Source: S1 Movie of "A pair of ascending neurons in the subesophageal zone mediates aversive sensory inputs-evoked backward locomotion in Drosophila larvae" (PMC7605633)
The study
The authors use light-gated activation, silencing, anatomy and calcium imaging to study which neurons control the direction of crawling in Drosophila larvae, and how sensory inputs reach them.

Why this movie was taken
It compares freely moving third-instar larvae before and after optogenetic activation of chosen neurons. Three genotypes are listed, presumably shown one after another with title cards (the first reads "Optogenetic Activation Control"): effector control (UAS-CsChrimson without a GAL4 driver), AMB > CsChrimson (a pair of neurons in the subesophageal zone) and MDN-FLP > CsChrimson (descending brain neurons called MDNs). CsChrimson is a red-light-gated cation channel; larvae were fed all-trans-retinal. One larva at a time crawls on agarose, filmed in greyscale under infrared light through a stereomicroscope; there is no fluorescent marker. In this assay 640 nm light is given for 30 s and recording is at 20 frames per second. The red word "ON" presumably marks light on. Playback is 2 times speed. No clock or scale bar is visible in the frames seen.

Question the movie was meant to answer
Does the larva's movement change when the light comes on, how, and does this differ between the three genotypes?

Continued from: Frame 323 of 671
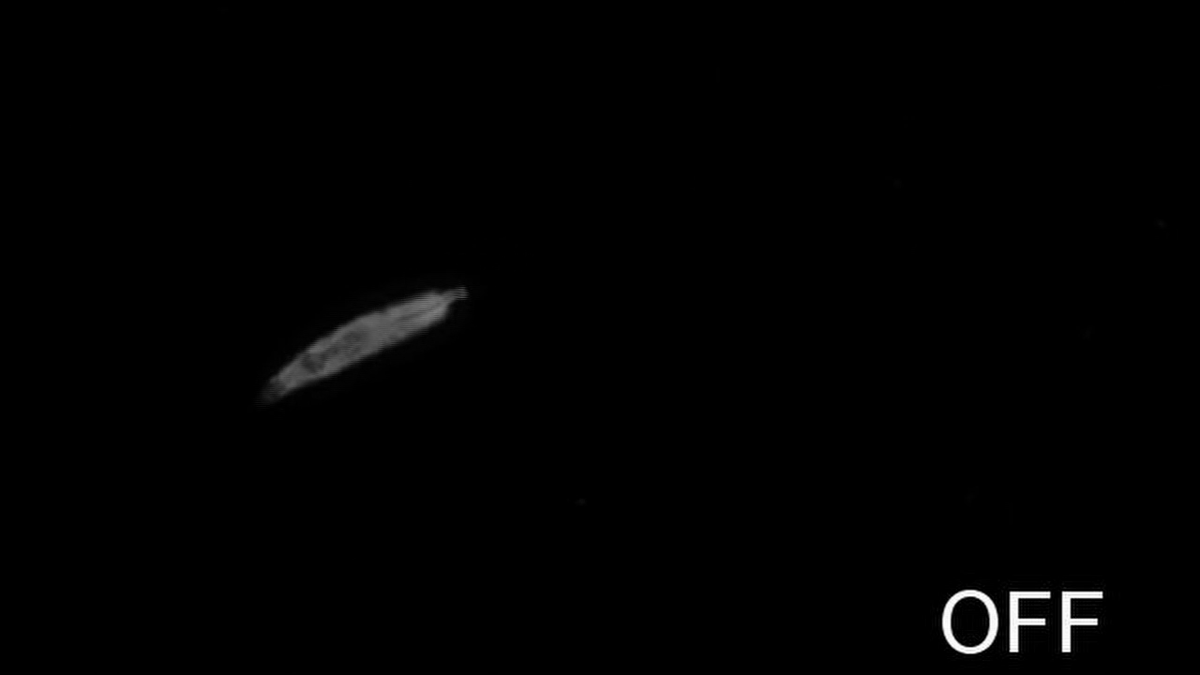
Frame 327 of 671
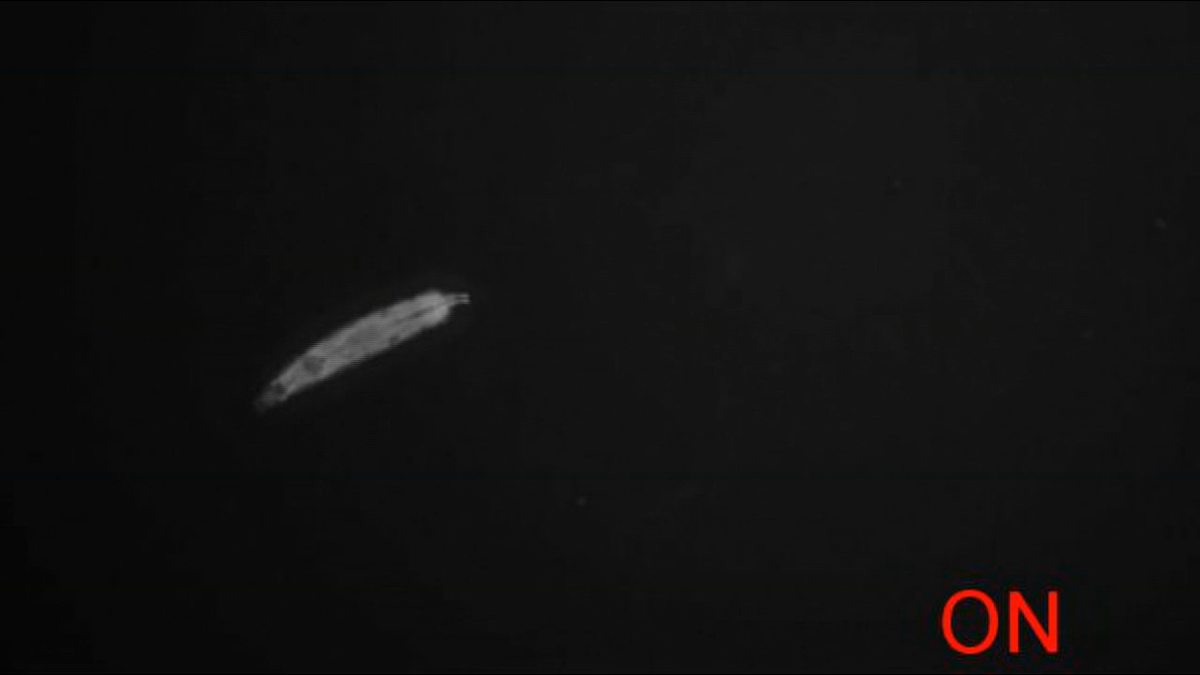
The larva's AMB neurons now come under optogenetic drive, but its body has not yet reversed. CsChrimson should open within milliseconds of red light arriving, so the AMB pair is probably already depolarizing. Even so, the head edges forward by only a few percent of body length while the spiracles hardly shift, so the body lengthens slightly. This fits the end of the stride already under way, with the rear anchored as anterior segments elongate, much as in the control at light onset.

The rear end looks blunter and its paired spiracles separate more clearly, perhaps from a slight roll or a change in terminal muscle tone. The tail has not moved appreciably backward, so this is not evidence of a backward wave. The front's gentle bend also persists from before light. Any AMB effect must still pass through downstream neurons to the motor neurons, and this brief interval is too short to show whether it changes crawling direction.

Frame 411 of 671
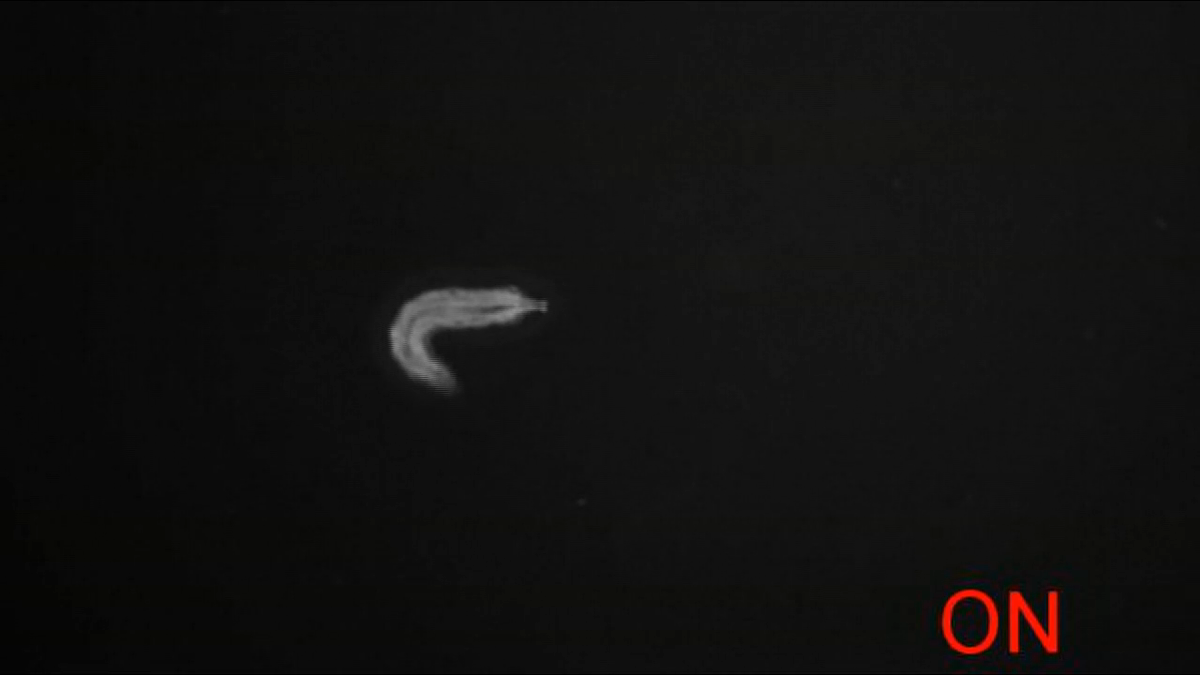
AMB activation is followed by a switch from forward to backward crawling. The larva first completes its forward stride, its head reaching out by another few percent of body length while the tail stays anchored. The front then pulls back and swings away from the earlier bend. The tail edges briefly toward the head and then moves away from it, about 20 frames after light onset. This becomes a rhythm of three retreats: each time the head withdraws first, the rear bunches up or pauses, and the spiracles then step back by about a tenth of a body length. That head-first order fits contraction travelling from head to tail. The backward steps come about 23 frames apart, slower than the forward strides before light. In all the tail gains close to a third of a body length and the head withdraws the same way, so the whole body moves. AMB neurons probably recruit a backward command, perhaps through MDNs. The control kept moving forward under light, so the channel's drive is the likelier cause, though this is one larva.

During the last retreat the head withdrawal runs into a sharp fold of the front half to one side, bringing the head partly around toward the tail. Strong one-sided longitudinal contraction probably produces it. In the same study a control larva touched at the head also backs up and then folds sharply, so the turn resembles natural escape, but whether AMB drives it is unclear.

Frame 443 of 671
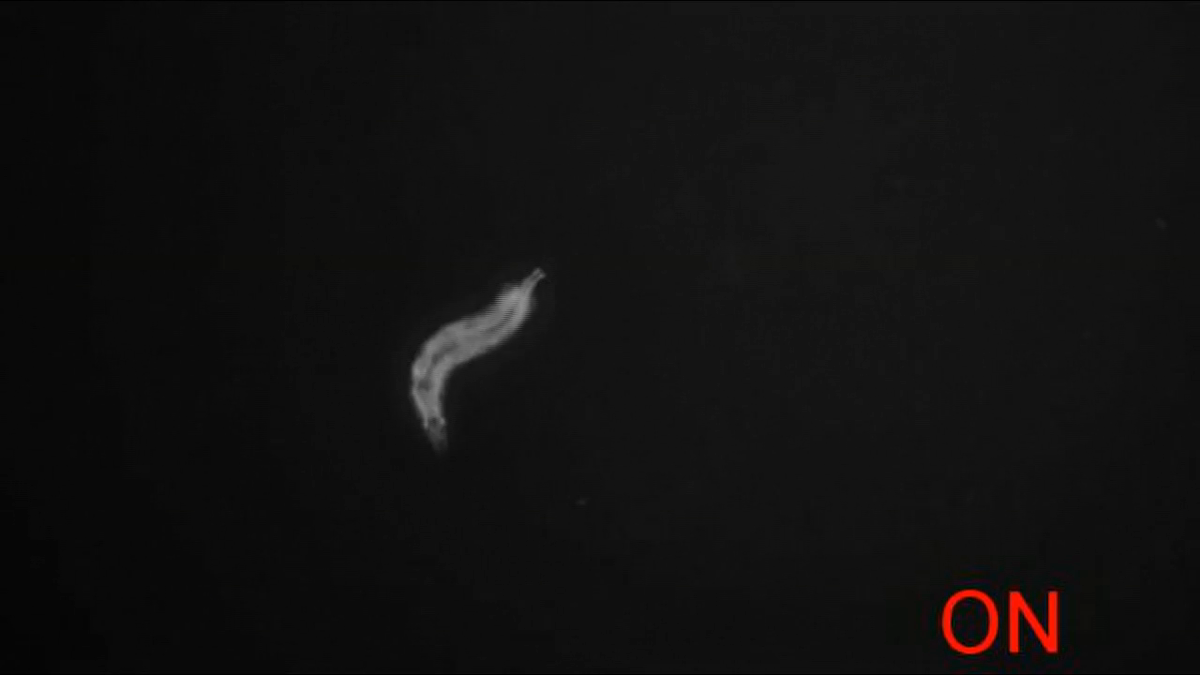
The AMB-activated larva opens its sharp bend and realigns its body, but makes no clear backward stride in this interval. For most of it, the head reaches outward on its new heading while the tail tip barely shifts, as expected if one-sided anterior contraction eases and the front segments elongate against an anchored rear. The head then pulls back slightly. Soon after, the rear releases and swings quickly away from the head, leaving the body in a shallow S.

The fast tail movement is largely sideways to its former axis, so it could be passive straightening helped by contraction on the formerly stretched side of the body. The brief head retraction before it could instead mark the start of a head-to-tail wave, but the head ends farther out, so this is uncertain.

With light still on, AMB drive is therefore compatible with reorientation as well as retreat. The next strides should show whether backward crawling resumes or forward crawling takes over.

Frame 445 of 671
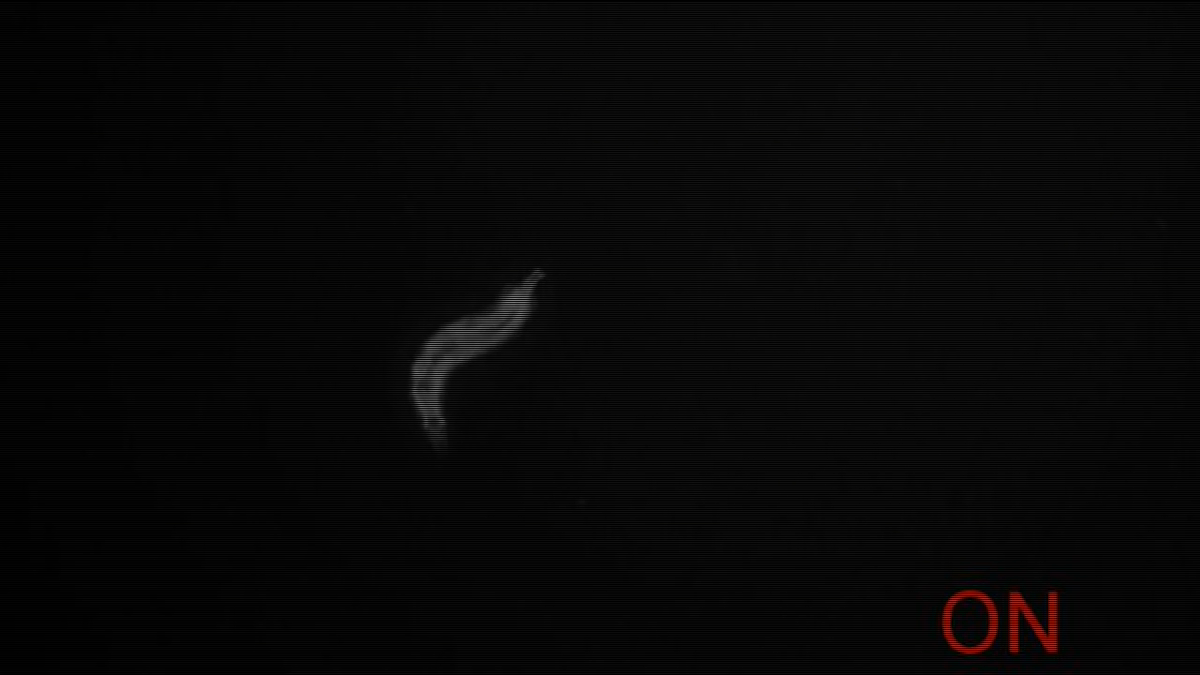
The AMB-activated larva holds its shallow S-shaped posture, with neither head nor spiracles clearly moving. The whole picture, including the "ON" label, dims together as the clip fades out, so this is not a loss of optogenetic drive or a change in the animal.

The sequence therefore ends with AMB neurons still driven, leaving open whether the brief head retraction began another backward wave, and whether forward crawling returns after light off. This larva crawled forward before light, then retreated by about a third of a body length and turned sharply under light, whereas the control kept striding forward. That supports AMB activity favouring backward crawling, probably through downstream command neurons, but the visible retreat was limited and mixed with reorientation. If MDNs are one such target, driving them directly in the next genotype should also produce backward crawling, although a match alone would not prove that AMB acts through them.

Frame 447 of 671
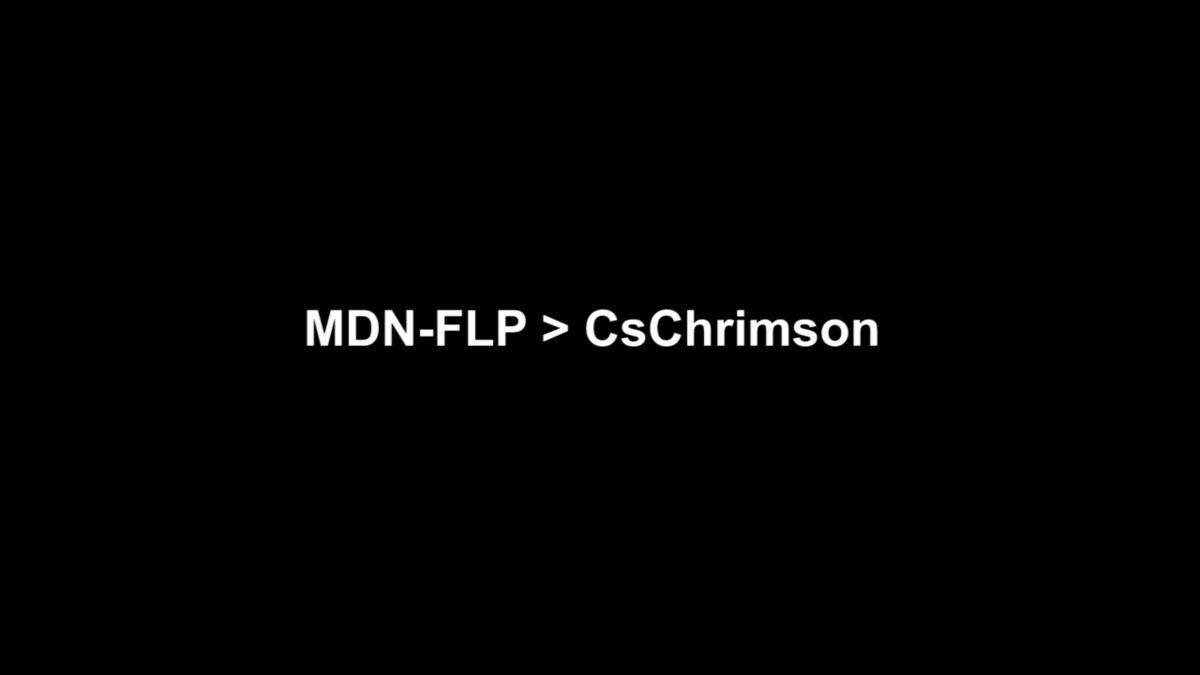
The experiment now turns to a larva whose MDNs should carry CsChrimson, so red light should drive these descending brain neurons directly, bypassing any input they receive from AMB. The "FLP" in the name probably means that a recombinase restricts expression to MDNs, making effects from other neurons less likely. No animal is visible yet.

In other larval work, MDNs switch crawling in two ways: they excite premotor neurons active in backward waves, and they recruit Pair1 neurons in the subesophageal zone, which inhibit A27h, a premotor neuron used in forward waves. Blocking one program while starting the other should prevent opposing waves from colliding.

If MDN drive is sufficient here, forward strides should give way to repeated tail-leading ones soon after light onset. Longer, straighter retreat than the AMB larva's would suggest that AMB drives the backward command more weakly or also engages turning circuits, though one animal per genotype cannot settle this.

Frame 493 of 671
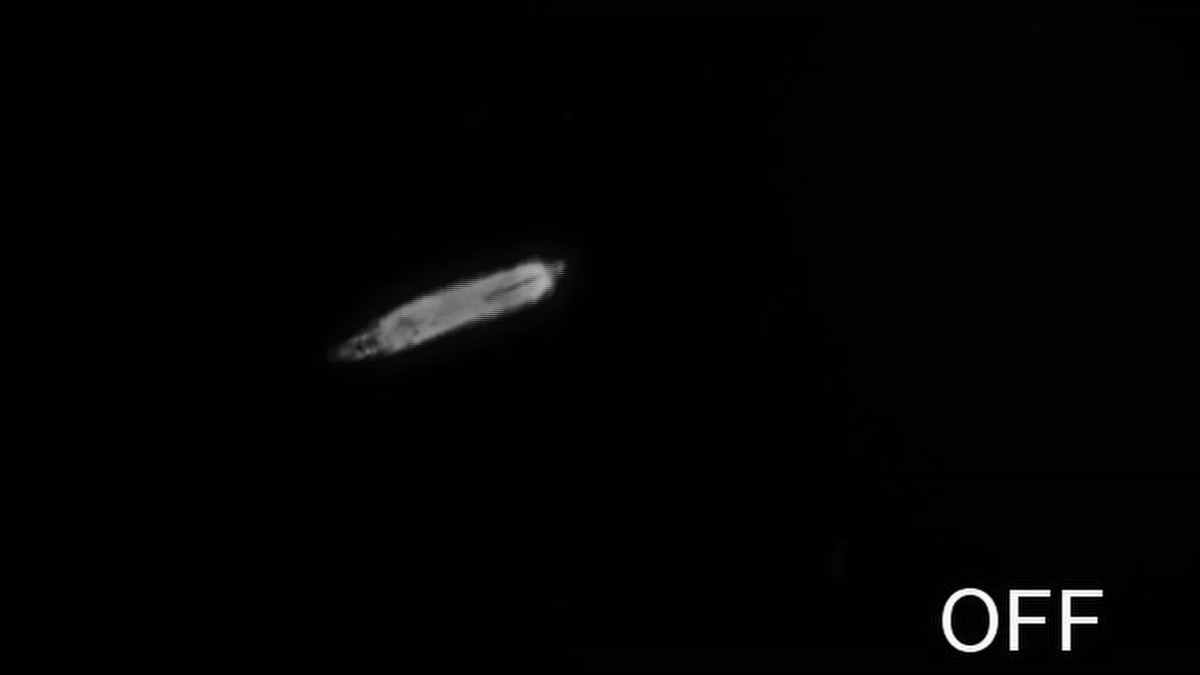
The MDN > CsChrimson larva is now on the agarose with the activating light off, so its MDNs should be free of optogenetic drive and its posture reflects its own motor activity. The body is almost straight, suggesting similar muscle tone on the left and right and no turn under way. The dim, tapered end with dark internal patches is probably the head, and the small projection at the opposite, blunt end probably marks the posterior spiracles.

The rear is broad while the front is narrow, much as in the control when posterior segments contracted at the start of a forward stride. A forward wave may therefore be starting here, but a single view cannot separate contraction from this larva's normal shape. Interlaced edges around the tail suggest that it is moving, without revealing the direction. Its stride before light onset is still needed as the baseline for judging any MDN-driven reversal.

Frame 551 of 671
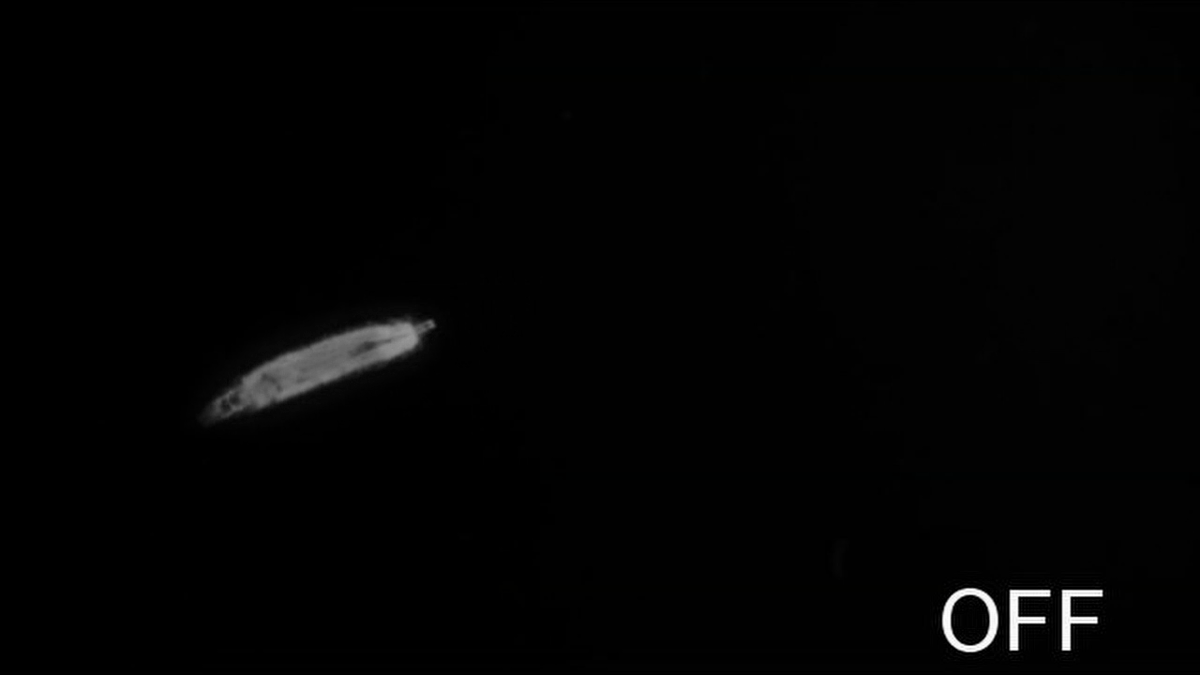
The MDN > CsChrimson larva crawls forward while the activating light is off, so its cord is already running a forward program before the MDNs are driven. The tapered end leads and the spiracles trail, which confirms the head assignment. Both ends gain a little over half a body length in about five quick, short strides, roughly an eighth of a body length every 12 to 13 frames. In the clearer strides the rear becomes compact as the tail steps up, a notch in the outline then passes forward along the body, and the head steps out about 8 frames after the tail, so contraction is travelling from tail to head. The next tail step follows almost as soon as the head extends; other larval work describes such coupling, with a wave's arrival at the head pushing the tail forward to start the next stride (PMC9199175).

Midway, the head bends to one side while the tail keeps coming up. The front then extends and straightens, leaving the heading almost unchanged. Left and right anterior muscles probably contracted unequally for a moment, much as in the control.

The broad, blunt rear persists through most of this advance, so it is not by itself evidence of the starting wave I suggested earlier. This larva now has a clear forward baseline against which a light-driven reversal would stand out.

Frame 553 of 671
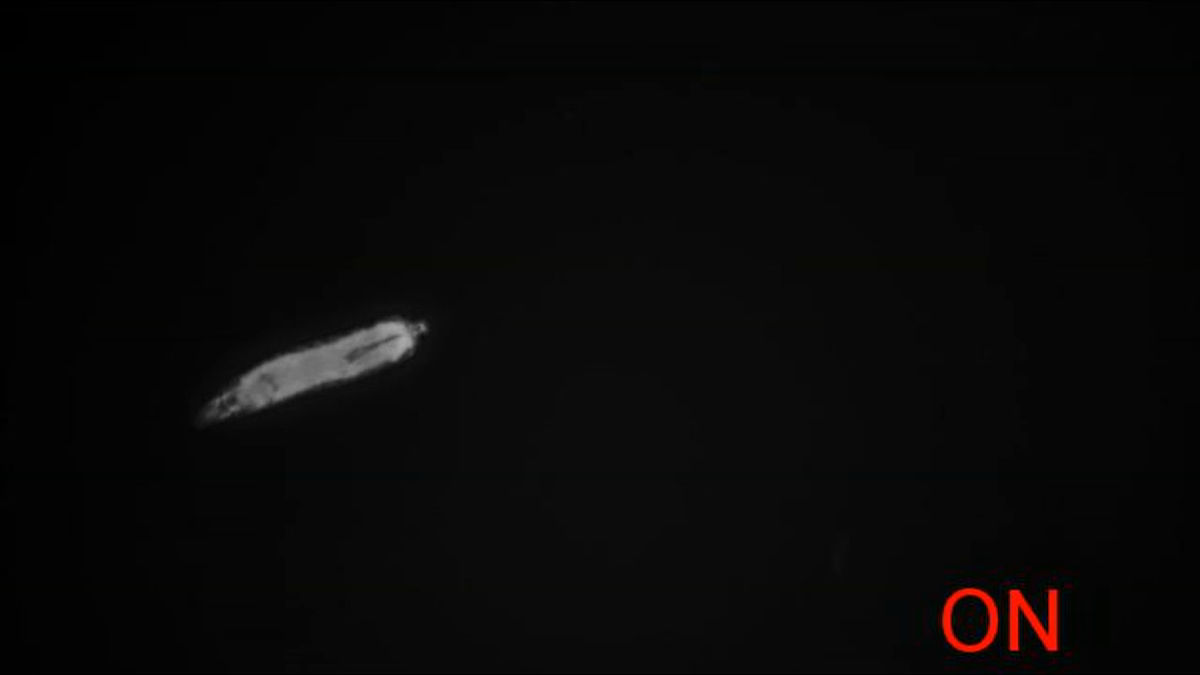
The larva's MDNs now come under optogenetic drive, but its body is still in the forward stride it had begun. The spiracles move toward the head by roughly 3% of body length, while the head holds almost still or edges forward. The body shortens slightly and the rear becomes blunter, as expected when posterior longitudinal muscles contract at the start of a forward wave. The dark streak between the bright tissues of the rear also stands out more, perhaps because compression shifts the internal organs. The background brightens slightly with the label change, which supports real light onset.

CsChrimson is probably already depolarizing the MDNs, yet the tail is moving the wrong way for a reversal, so motor output has not visibly switched. The next phase is informative: head extension would mean this wave completes despite MDN drive, whereas an early halt would suggest that the forward circuit is being inhibited, possibly through Pair1 and A27h.

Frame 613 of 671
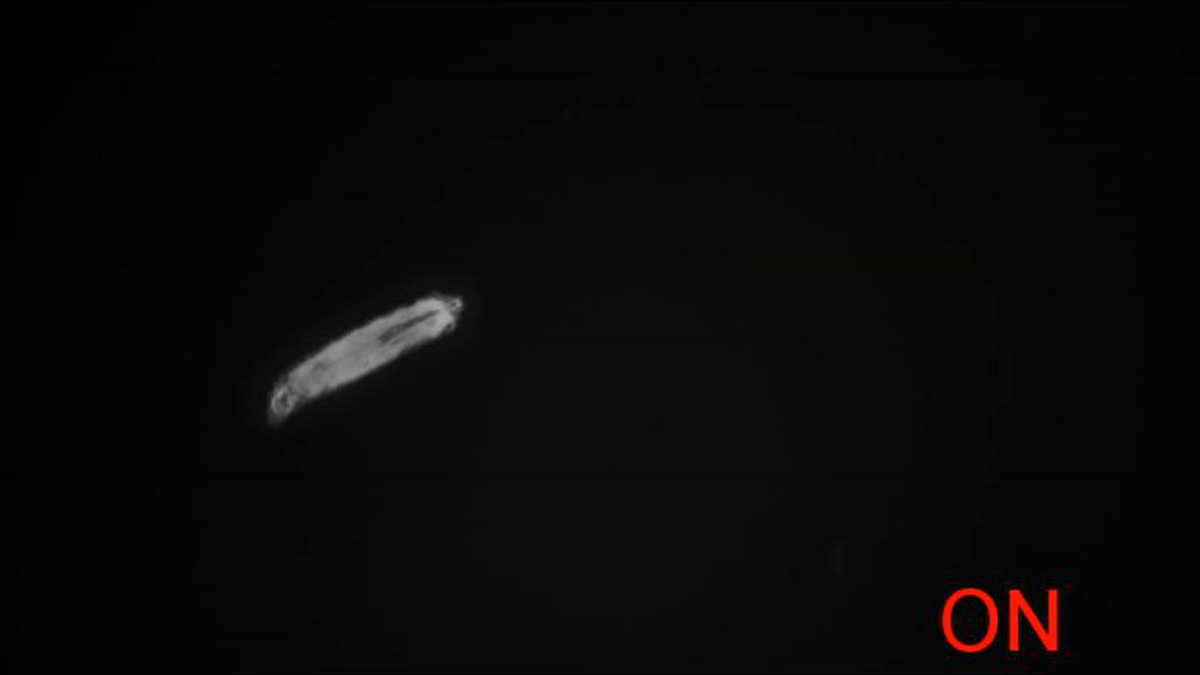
The MDN-driven larva abandons its forward stride and crawls backward. The notch in its rear half, which in the previous strides moved on toward the head, stays put for a few frames. The contraction then seems to pass back to the tail: the last segments bunch up, and within about 8 frames of light onset the spiracles are moving away from a head that has neither extended appreciably nor withdrawn. This early halt fits inhibition of the forward circuit, possibly through Pair1 and A27h, although neither is visible here. Relaxation of the rear could explain this first part, but not what follows.

The head next pulls back and bends to one side, then re-extends as the rear compacts and edges toward the head; only after that do the spiracles step away again, and the rear stretches. This is a full backward cycle, with contraction passing from head to tail. A second head withdrawal follows, sharper and bent to the same side, while the tail barely shifts. The spiracles have retreated 15–20% of body length overall. The bends probably reflect unequal left-right contraction of anterior segments.

MDN drive thus reverses this larva, as AMB drive did in another. The longer, straighter retreat I proposed has not appeared so far.

